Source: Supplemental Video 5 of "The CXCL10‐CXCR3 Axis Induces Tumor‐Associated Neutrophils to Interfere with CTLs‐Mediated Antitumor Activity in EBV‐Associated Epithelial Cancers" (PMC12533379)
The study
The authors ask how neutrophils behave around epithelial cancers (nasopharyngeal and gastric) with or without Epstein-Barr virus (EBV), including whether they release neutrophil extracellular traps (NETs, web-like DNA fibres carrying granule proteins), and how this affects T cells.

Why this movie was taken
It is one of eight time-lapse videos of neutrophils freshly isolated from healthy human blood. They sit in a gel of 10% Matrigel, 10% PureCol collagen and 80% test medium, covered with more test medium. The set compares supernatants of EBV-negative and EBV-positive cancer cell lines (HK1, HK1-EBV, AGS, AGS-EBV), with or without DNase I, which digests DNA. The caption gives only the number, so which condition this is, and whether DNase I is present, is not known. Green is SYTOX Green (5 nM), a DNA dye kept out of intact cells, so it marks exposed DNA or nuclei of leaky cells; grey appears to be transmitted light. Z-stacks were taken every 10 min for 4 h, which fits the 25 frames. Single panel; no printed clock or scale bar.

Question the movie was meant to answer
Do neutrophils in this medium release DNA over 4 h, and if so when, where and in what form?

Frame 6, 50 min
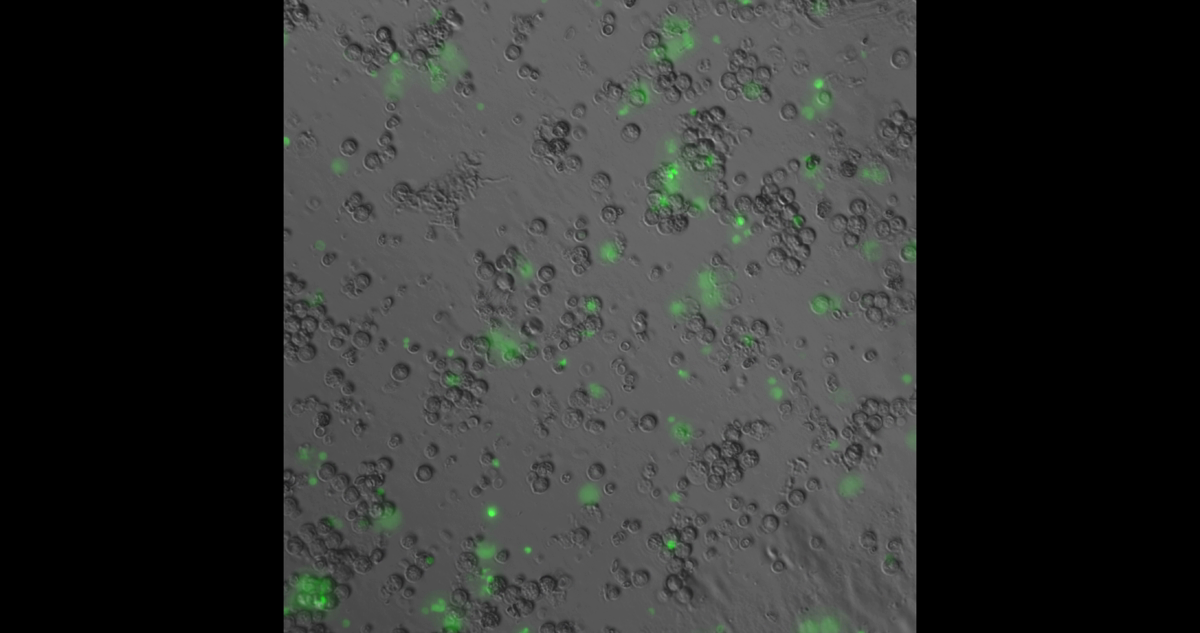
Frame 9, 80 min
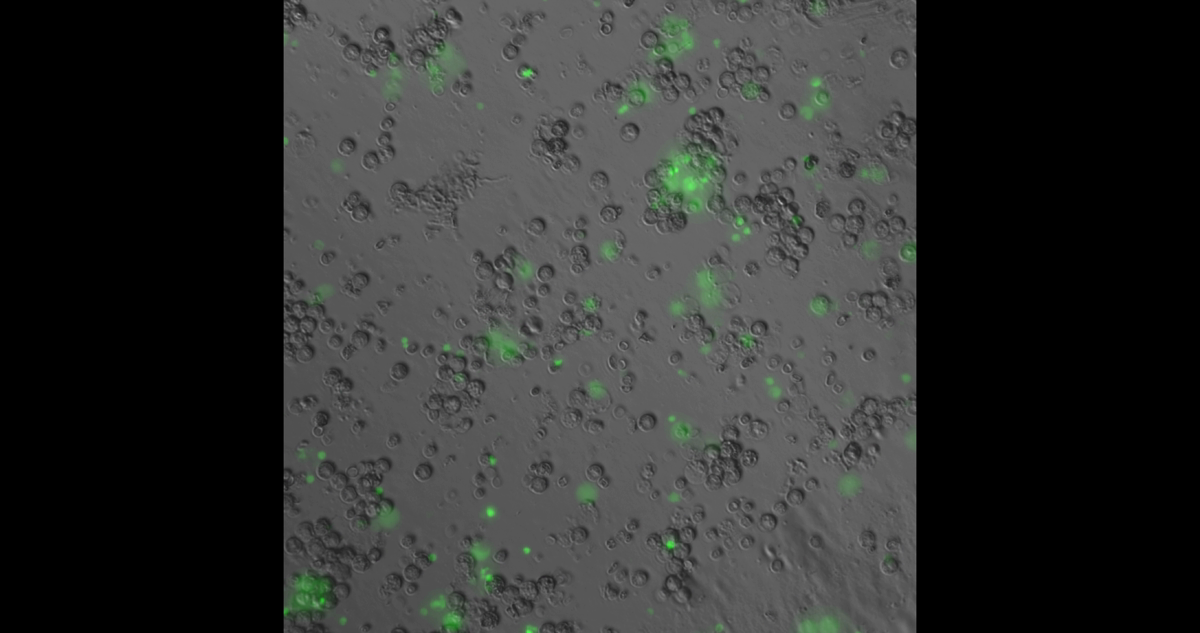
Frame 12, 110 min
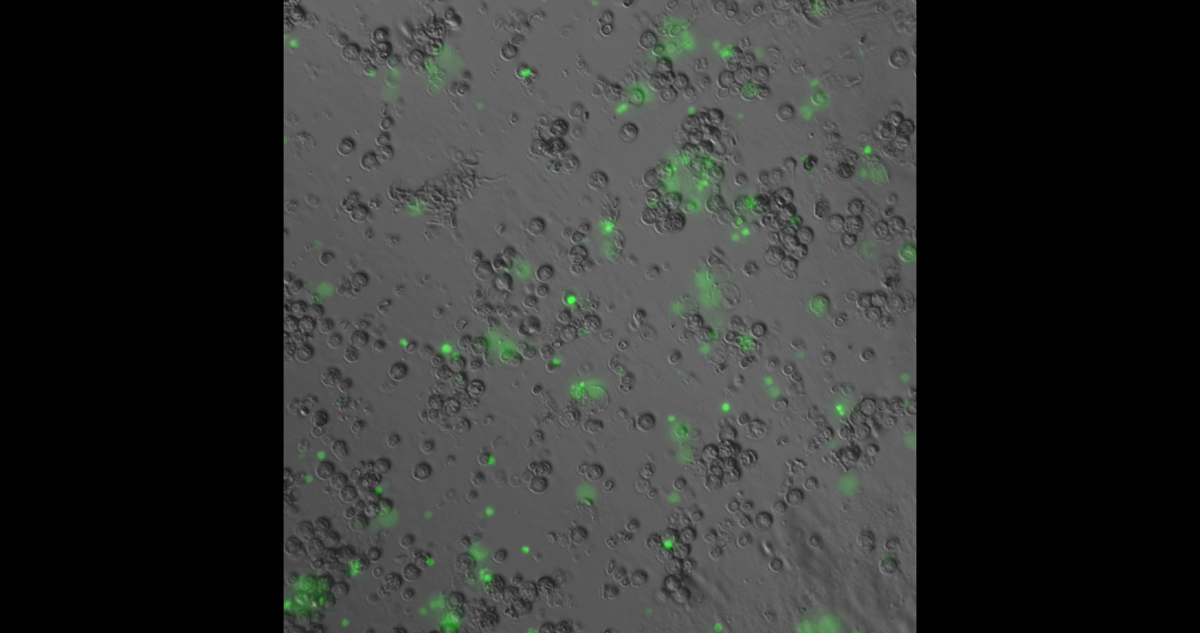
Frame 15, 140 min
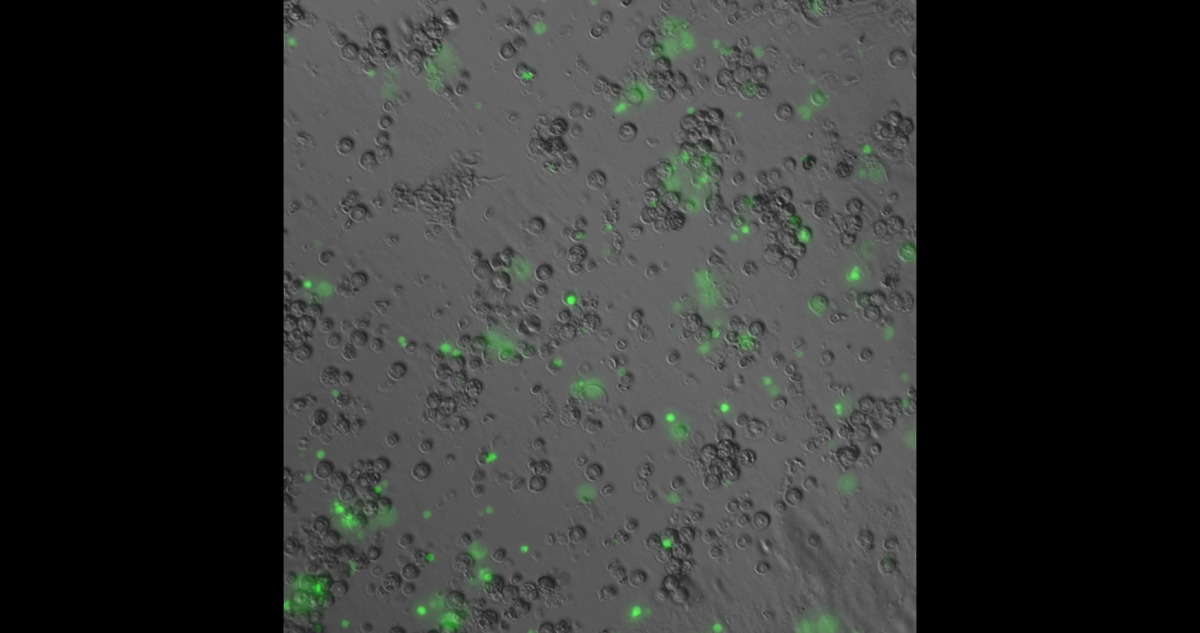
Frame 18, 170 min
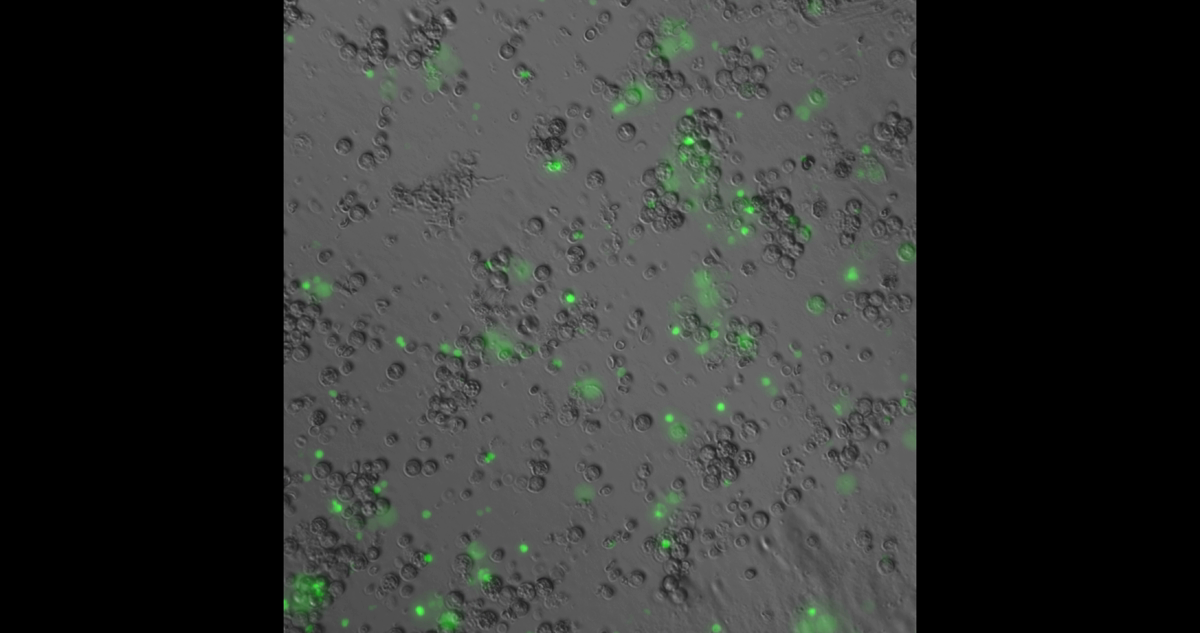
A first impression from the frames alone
Two neighbouring cells show opposite DNA fates: one disperses within about 40 min, the other stays compact for 150 min. Seen: one cell begins to stain at 50 min, peaks at 60 as a lumpy signal, dims from 70 to 90 and leaves granular material with little SYTOX. About one cell width away, a smooth compact body turns bright at 90 min and remains bright to 240. They share medium, gel, illumination and any DNase, so bulk conditions alone do not easily explain the difference. Inference: the cells probably differ intrinsically, with loosened, accessible chromatin in the first and condensed, apoptotic-type chromatin in the second. The pair is an internal control that the pooled fading rates in the notes do not use.

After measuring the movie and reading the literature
Neighbouring dying cells: one fades, one stays lit
Two neighbouring cells in the same gel died differently: a large grainy cell burst, and its DNA stain was almost gone 70 minutes after its peak, while a smaller round cell kept a bright compact DNA ball for 2.5 hours; in this one movie all 10 of the most compact newly stained bodies kept their stain for 40 minutes and 12 of 22 diffuse ones lost most of it.

What decides the mechanism could not be tested: there are no death or cell-type markers, no z-stack and no DNase label, and Figure S3A, made from these videos, could not be opened.

What is seen is clear for one pair. Cell A is large and granular. Between 40 and 50 min its outline breaks and a lumpy DNA signal appears. It peaks at 60 min and falls with a half-life of about 14 min, to 17% at 100 min and almost nothing at 130 min, leaving a sharp granular remnant. Cell B, 20 px away, is smaller and round. At 90 min it shows a smooth bright ball that still holds 70% of its maximum at 240 min. "Disperses" is not shown: A's signal shrinks in place, and the clipped display would hide a faint cloud. B is saturated for part of its life.

Simple artefacts fit badly. A's remnant stays sharp, a 12 px aperture shows the same loss as 7 px, and B argues against bleaching. At 18 px A keeps 0.39, probably because B's glow enters.

The reader's own refuting test was whether form at onset predicts persistence. In Video 5 it does, over 40 newly stained bodies: rho 0.70, all 10 compact bodies keep at least 81% after 40 min, and 12 of 22 diffuse ones fall below 40%, while 6 of 22 keep over 70%. The first stained frame alone gives 0.77. A second pipeline gives a weaker 0.54, with 1 of 11 compact bodies fading. The pair itself is not extreme at onset (0.44 and 0.53).

The rule does not clearly generalise. Bodies already stained at the start show no link in Video 5. In five other movies the correlation is positive in four and significant in three, but Video 1's does not involve fading, compact new bodies number only nine, and two of them fade. None of 11 new diffuse bodies fades in Videos 1 and 3. So the well matters too; DNase, density and background are candidates.

The likeliest reading is two modes of death side by side: lysis with open chromatin, and late membrane failure around a condensed nucleus. That is inference. A necrotic burst could look like A, and a lymphocyte could look like B. The cells differed in size beforehand, so the pair is not a clean internal control.

The paper sorts compact nuclei from NETs at end point. The nearest paper opened already states that DNA leaves NETotic cells and stays in apoptotic or necrotic ones. What is left is a modest count in one movie.

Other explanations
1. Different cell types or pre-existing states, not different chromatin fates of like cells (about 30%). For: about 18 against 12 px before staining; B could be a lymphocyte. Against: neutrophil purity >95% reported. Not tested. It would make the pair a poor internal control.
2. A only left focus (about 7%). For: no z-stack. Against: its granular remnant stays sharp, local sharpness is steady in frames 5-20 (855-1174; it rises to 1159-1348 in frames 22-25, after A has gone), and r 12 gives the same loss as r 7. The 0.39 at r 18 is likely contaminated by B.
3. Bleaching (about 3%). Against: B beside it has a half-life of about 240 min against 14 min, though B is saturated. Faster bleaching of loosely bound dye is not excluded.
4. DNase I or other nucleases digest open but not packed chromatin (30-40% as a contributor, compatible with the best reading). For: about half or more of new diffuse bodies fade in Videos 2, 5, 6, 7 and 0 of 11 in Videos 1 and 3. Against: labels unknown; old diffuse bodies persist in Video 5.
5. Display clipping of faint DNA exaggerates A's disappearance (contributes): background is exactly 0. It cannot explain the fall from 15,009 to 5,771 while A is bright.

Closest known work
Nearest: PMC5423591 (opened by keyword): time-lapse; in NETosis DNA leaves the cell, in necrosis or apoptosis it stays inside. Same contrast as A and B; differs in stimuli and gives no lifetimes in the passages read.
PMC13012954 (opened by keyword): live pipeline separating NETotic, apoptotic and necrotic cells; reports necrotic cells giving NET-like clouds, a caution for A.
PMC10285529 (opened by keyword): classes of nuclei and membrane state coexist, with different area and brightness.
PMC6138659 (opened by keyword): chromatin swelling then membrane rupture; broad spread of onset times.
PMC5919968 (opened by keyword): condensed and decondensed nuclei counted in UV-treated populations.
PMC9959986 (opened by keyword): NETs degraded after 1.5 h, artificial DNA-histone meshes only by 24 h.
Left as new: a cell-by-cell link between compactness at first staining and 40-min persistence, shown in one movie. None of the passages read measures it; papers were read in passages, not whole.

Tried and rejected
Focus loss of A (remnant in focus, r 12 same as r 7; r 18 gives 0.39, probably B's glow). Bleaching (B's half-life). Drift (8.7 px over 4 h, registered). Brightness as hidden cause (partial rho 0.69). Spreading of A's DNA out to 30 px: not found, limited by clipping. Diffuse form as a marker of quick loss in all bodies: rejected, those present at the start persist. Compact form as a sure marker of persistence: rejected, 1 of 11 in the second pipeline and 2 of 9 elsewhere fade. Reading DNase status from the movie: not possible. One script failed and was rewritten with local background. Automatic tracking is imperfect: body (453,353) rises to 2.34 because a neighbour lights up, and (543,27) and (641,613) vanish abruptly.

